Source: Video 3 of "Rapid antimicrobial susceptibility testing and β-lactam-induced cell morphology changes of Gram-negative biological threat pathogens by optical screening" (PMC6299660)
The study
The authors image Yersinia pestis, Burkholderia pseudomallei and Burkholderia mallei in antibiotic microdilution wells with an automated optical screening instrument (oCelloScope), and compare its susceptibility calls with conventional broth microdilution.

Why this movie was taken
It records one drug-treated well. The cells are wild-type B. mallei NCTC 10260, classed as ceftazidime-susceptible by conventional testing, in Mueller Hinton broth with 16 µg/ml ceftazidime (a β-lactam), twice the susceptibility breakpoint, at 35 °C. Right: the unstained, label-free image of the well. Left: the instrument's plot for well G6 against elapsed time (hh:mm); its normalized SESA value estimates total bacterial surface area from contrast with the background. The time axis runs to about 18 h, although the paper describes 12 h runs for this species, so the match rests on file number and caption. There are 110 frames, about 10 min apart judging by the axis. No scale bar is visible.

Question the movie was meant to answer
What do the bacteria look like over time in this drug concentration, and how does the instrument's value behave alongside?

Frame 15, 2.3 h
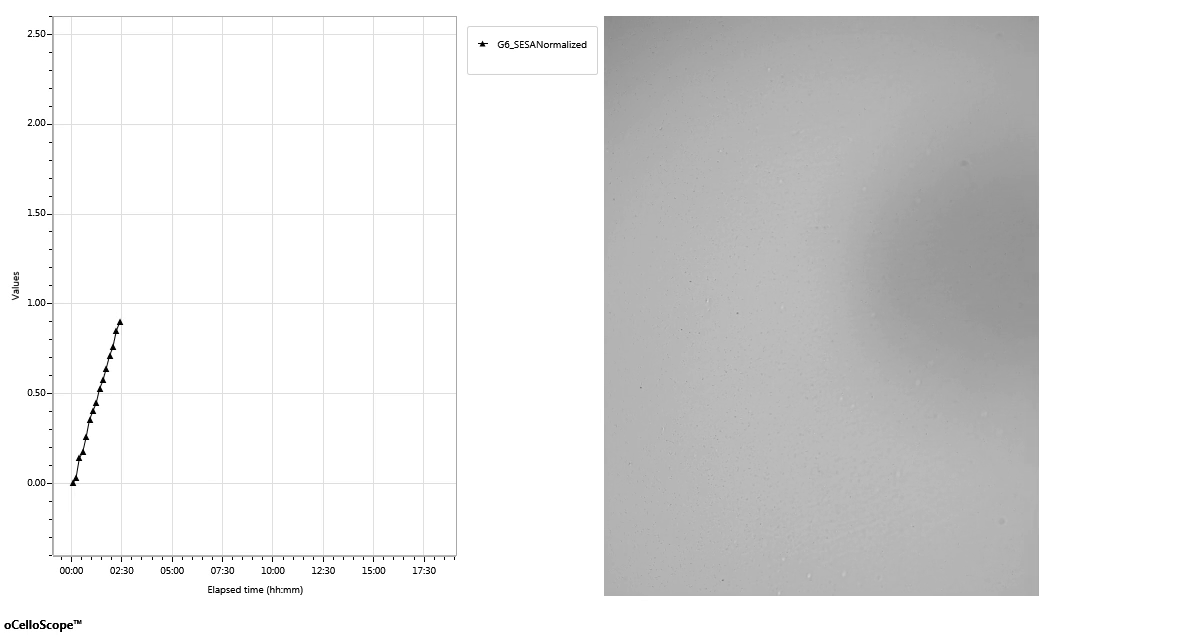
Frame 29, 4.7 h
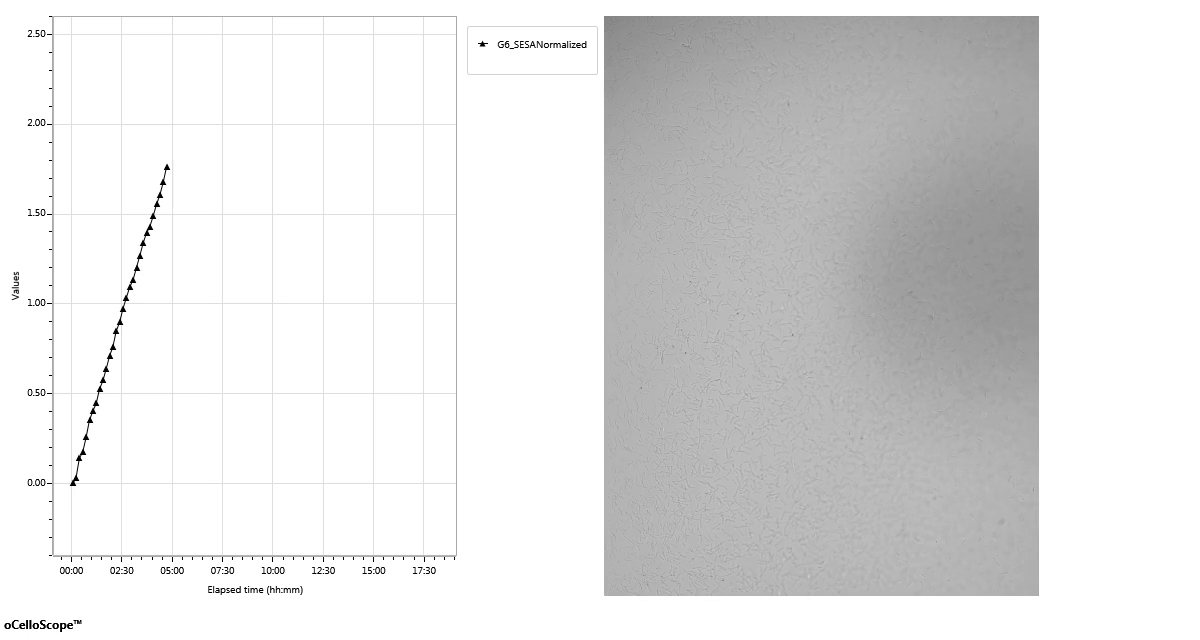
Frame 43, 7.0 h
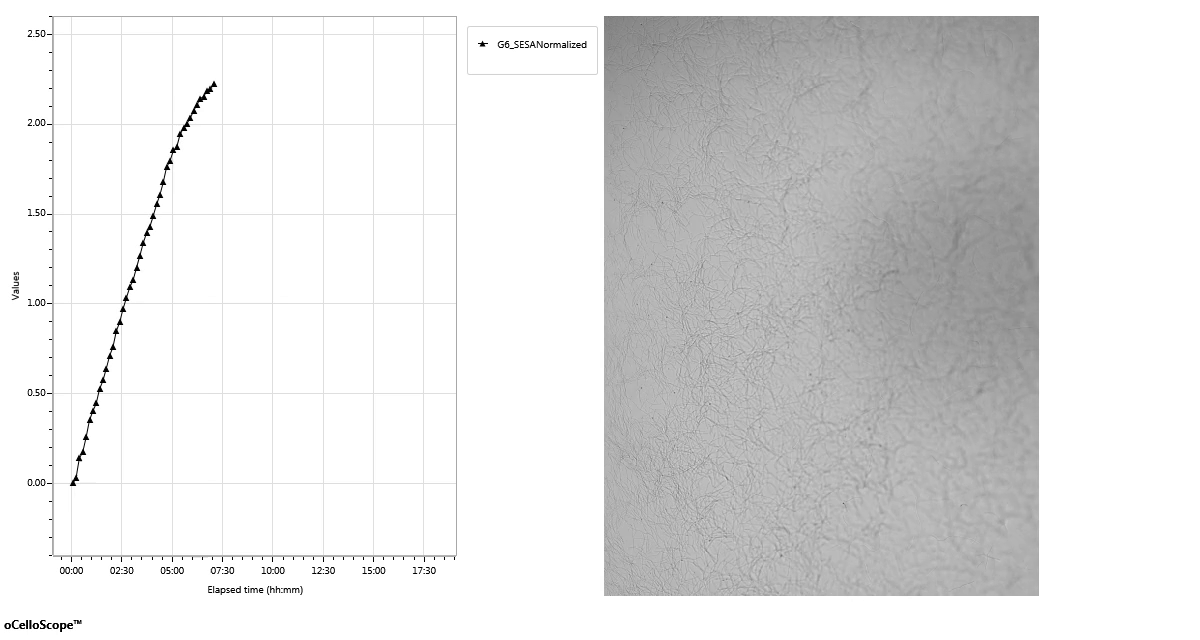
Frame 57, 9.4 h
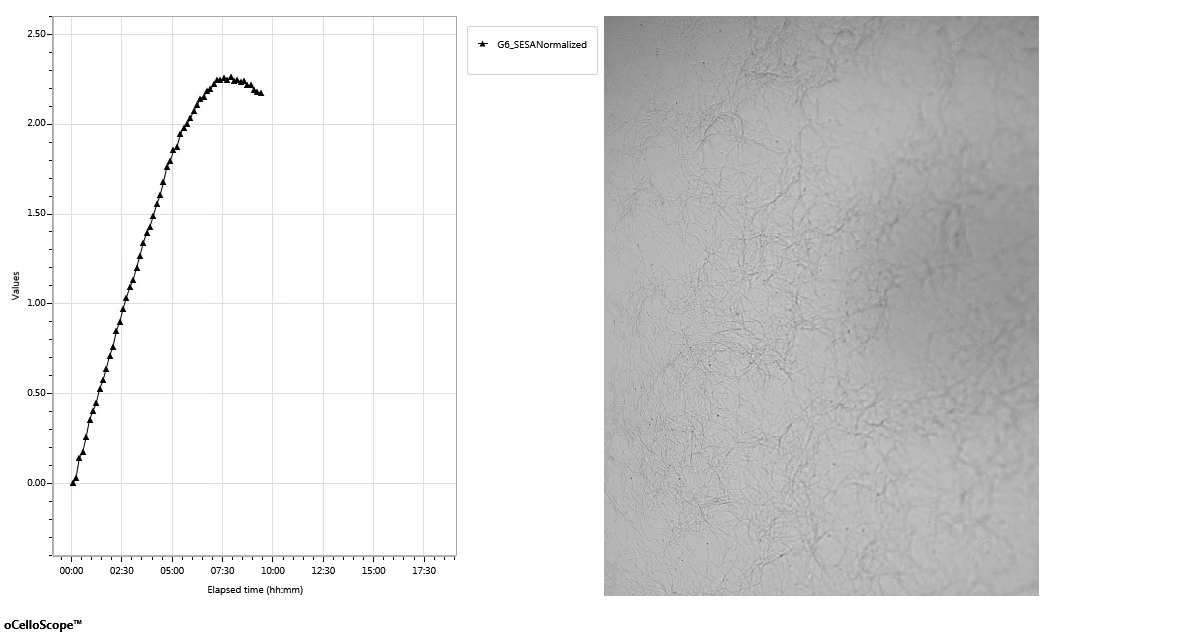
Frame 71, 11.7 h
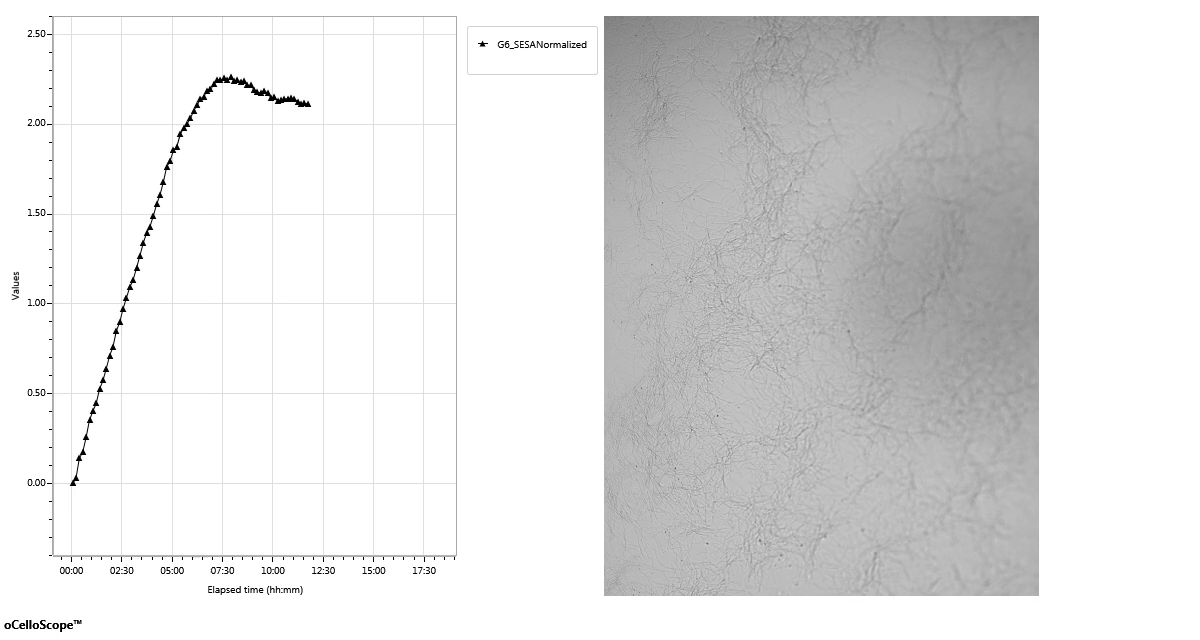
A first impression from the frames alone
The even mesh of filaments reorganizes into a coarse network within about two hours, starting before the surface-area peak. At 5.7 h the field is an even, fine texture. By 6.2-6.7 h crossing strands appear, and by 7.2-8.7 h the filaments form branching strands with open meshes, while SESA is still rising until about 7.3 h. The gathering therefore starts during net growth and is not only a result of death. B. mallei does not swim. A plausible inference is a length threshold: once filaments outgrow their mean spacing they snag, and drift or continued elongation pulls them into bundles. Released DNA, capsule or depletion attraction from shed polymer could add cohesion. Overlap from this gathering may cause part of the SESA slowdown, which would then not be purely a fall in growth rate.

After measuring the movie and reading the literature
Drug-stretched bacteria gather into a slowing net
In one well, glanders bacteria stretched into long threads by an antibiotic first formed an ever-changing even mesh, then gathered into a coarse net from about 6.4-6.6 hours, while the growth reading was still rising, and the net later became much more persistent.

First the limits. This is one well, with no replicate among the movies. Ten-minute sampling prevents tracking, and entanglement, stickiness and flow could not be separated.

Ceftazidime stops Burkholderia mallei dividing, so the rods become long threads. The first reader saw an even mesh become a coarse net before the surface-area value peaked. That is confirmed. In the sharp part of the field, clustering at constant coverage is flat from 3.5 to 6.2 h, leaves its plateau at 6.4-6.6 h and keeps rising; SESA peaks at 7.85 h. Four of four sub-regions pass an onset test, but one is weak and falls back. Measured absolutely, gaps still shrink until 7.2 h and open widely only later. Sharpness also drifts gradually across the onset; no focus step was found, but only one stable spot was available to check it.

The added result is persistence. Around 5-7 h the fine pattern is almost completely replaced each ten minutes, as in the drug-free well. The coarse density pattern begins to persist by 5.7 h and the thread-scale pattern after about 8 h. Persistence stays below that of anchored B. pseudomallei filaments, so this is slowing rather than complete arrest. The one drug-free B. mallei well never regained it.

Clustering alone is not special. B. pseudomallei under ceftazidime also gains it before its SESA peak, while staying in place, and sparse simulated threads growing in place do the same. Crowded simulated threads do not: near the onset coverage they are more even than this movie. Displacement is therefore the better reading here.

I conclude that unattached threads gathered (0.85), probably by entangling (0.5, untested). Cohesion is a live rival: strong dark spots appear after onset, but weaker ones rise at or before it and are confounded by crossings. The length-threshold idea is consistent with a crude estimate, no more.

The claim that gathering explains the SESA slowdown is mostly unsupported. The slope falls from 0.34 to 0.18 per hour between 4.7 and 6.1 h, before gathering; a later 17% rise in dark signal per area leaves room for some overlap.

The paper plots this SESA curve in Fig. 4C, and Fig. 4E shows a dense strand at 8 h without comment. Table S1 says 'filaments'. Table 3 was not opened as an image. The nearest opened principle is a theory of growing actin filaments that bundle and become trapped. What remains new is the timed sequence in one well of drug-elongated bacteria. Faster imaging, replicate wells, varied seeding density, DNase and a capsule mutant would decide the cause.

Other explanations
1. Cohesion from released DNA, capsule or shed polymer as main cause: 0.20. For: strong compact dark spots, 0-4 per region before 7.3 h, reach 13-25 at 7.7-8.75 h. Against as trigger: they appear after onset. But weaker-threshold counts rise from 5.7-6.2 h, before or at onset; crossings confound them, so an early contribution is not excluded. Untested chemically.

2. Convection or settling sweeping filaments together: 0.13 as main cause. For: the density pattern drifts. Against: the one drug-free well did not coarsen, although short rods may simply not hold strands. Untested.

3. In-place elongation and overlap only: 0.08. For: sparse null and B. pseudomallei show strands can form without displacement. Against: the crowded null and near-zero fine correlation in this well.

4. Focus or depth change: 0.07. For: sharpness ratio falls across onset, spot dip at frame 41. Against: no step; spot otherwise stable within 1 px; clustering continues to rise after sharpness levels off.

5. Death or lysis alone: 0.02. Against: onset while SESA and covered area are rising. Viability was not measured.

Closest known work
PMC6299660 (source, opened): same movie; a still of the strands, no account of gathering or persistence.
Nearest principle, PMC5187503 (opened by keyword): theory of growing, diffusing actin filaments that bundle until entanglement arrests them. Same sequence in principle; differs in molecular scale and in assuming bundling on contact. Left as new: the timed sequence in antibiotic-elongated bacteria, in one well, cause untested.
PMC7364477 (opened by keyword): same group, B. pseudomallei filaments under beta-lactams; aggregation in drug-free cultures; no network dynamics in passages read.
PMC4632676 (opened by keyword): E. coli filaments on the same instrument; warns that crossing filaments spoil length measurement.
PMC9243289 and PMC6605025 (not opened; search results): depletion aggregation and autoaggregation, the cohesion rival.
The completed searches cover only titles and abstracts of open papers, so absence of a match is weak evidence.

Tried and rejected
A combined motion/clustering script returned nothing, probably a time-out; rerun in pieces. Displacement vectors were discarded where correlation peaks were about 0.2: the 5-8 px values are search noise. Convergent flow into strands could not be tracked. Absolute-threshold gaps went against early mesh opening and are kept as a limit. The clustering rise alone is not specific, since B. pseudomallei and sparse null simulations also show one. Early high frame correlation is at least partly fixed background. B. pseudomallei SESA values in a check carry a -0.5 axis offset; only peak times are used. Dark-spot counts are confounded by crossings and do not prove lysis. Most candidate dust spots were unstable, leaving one for the focus check. Filament length could not be measured after overlap. A last search was refused for lack of calls.

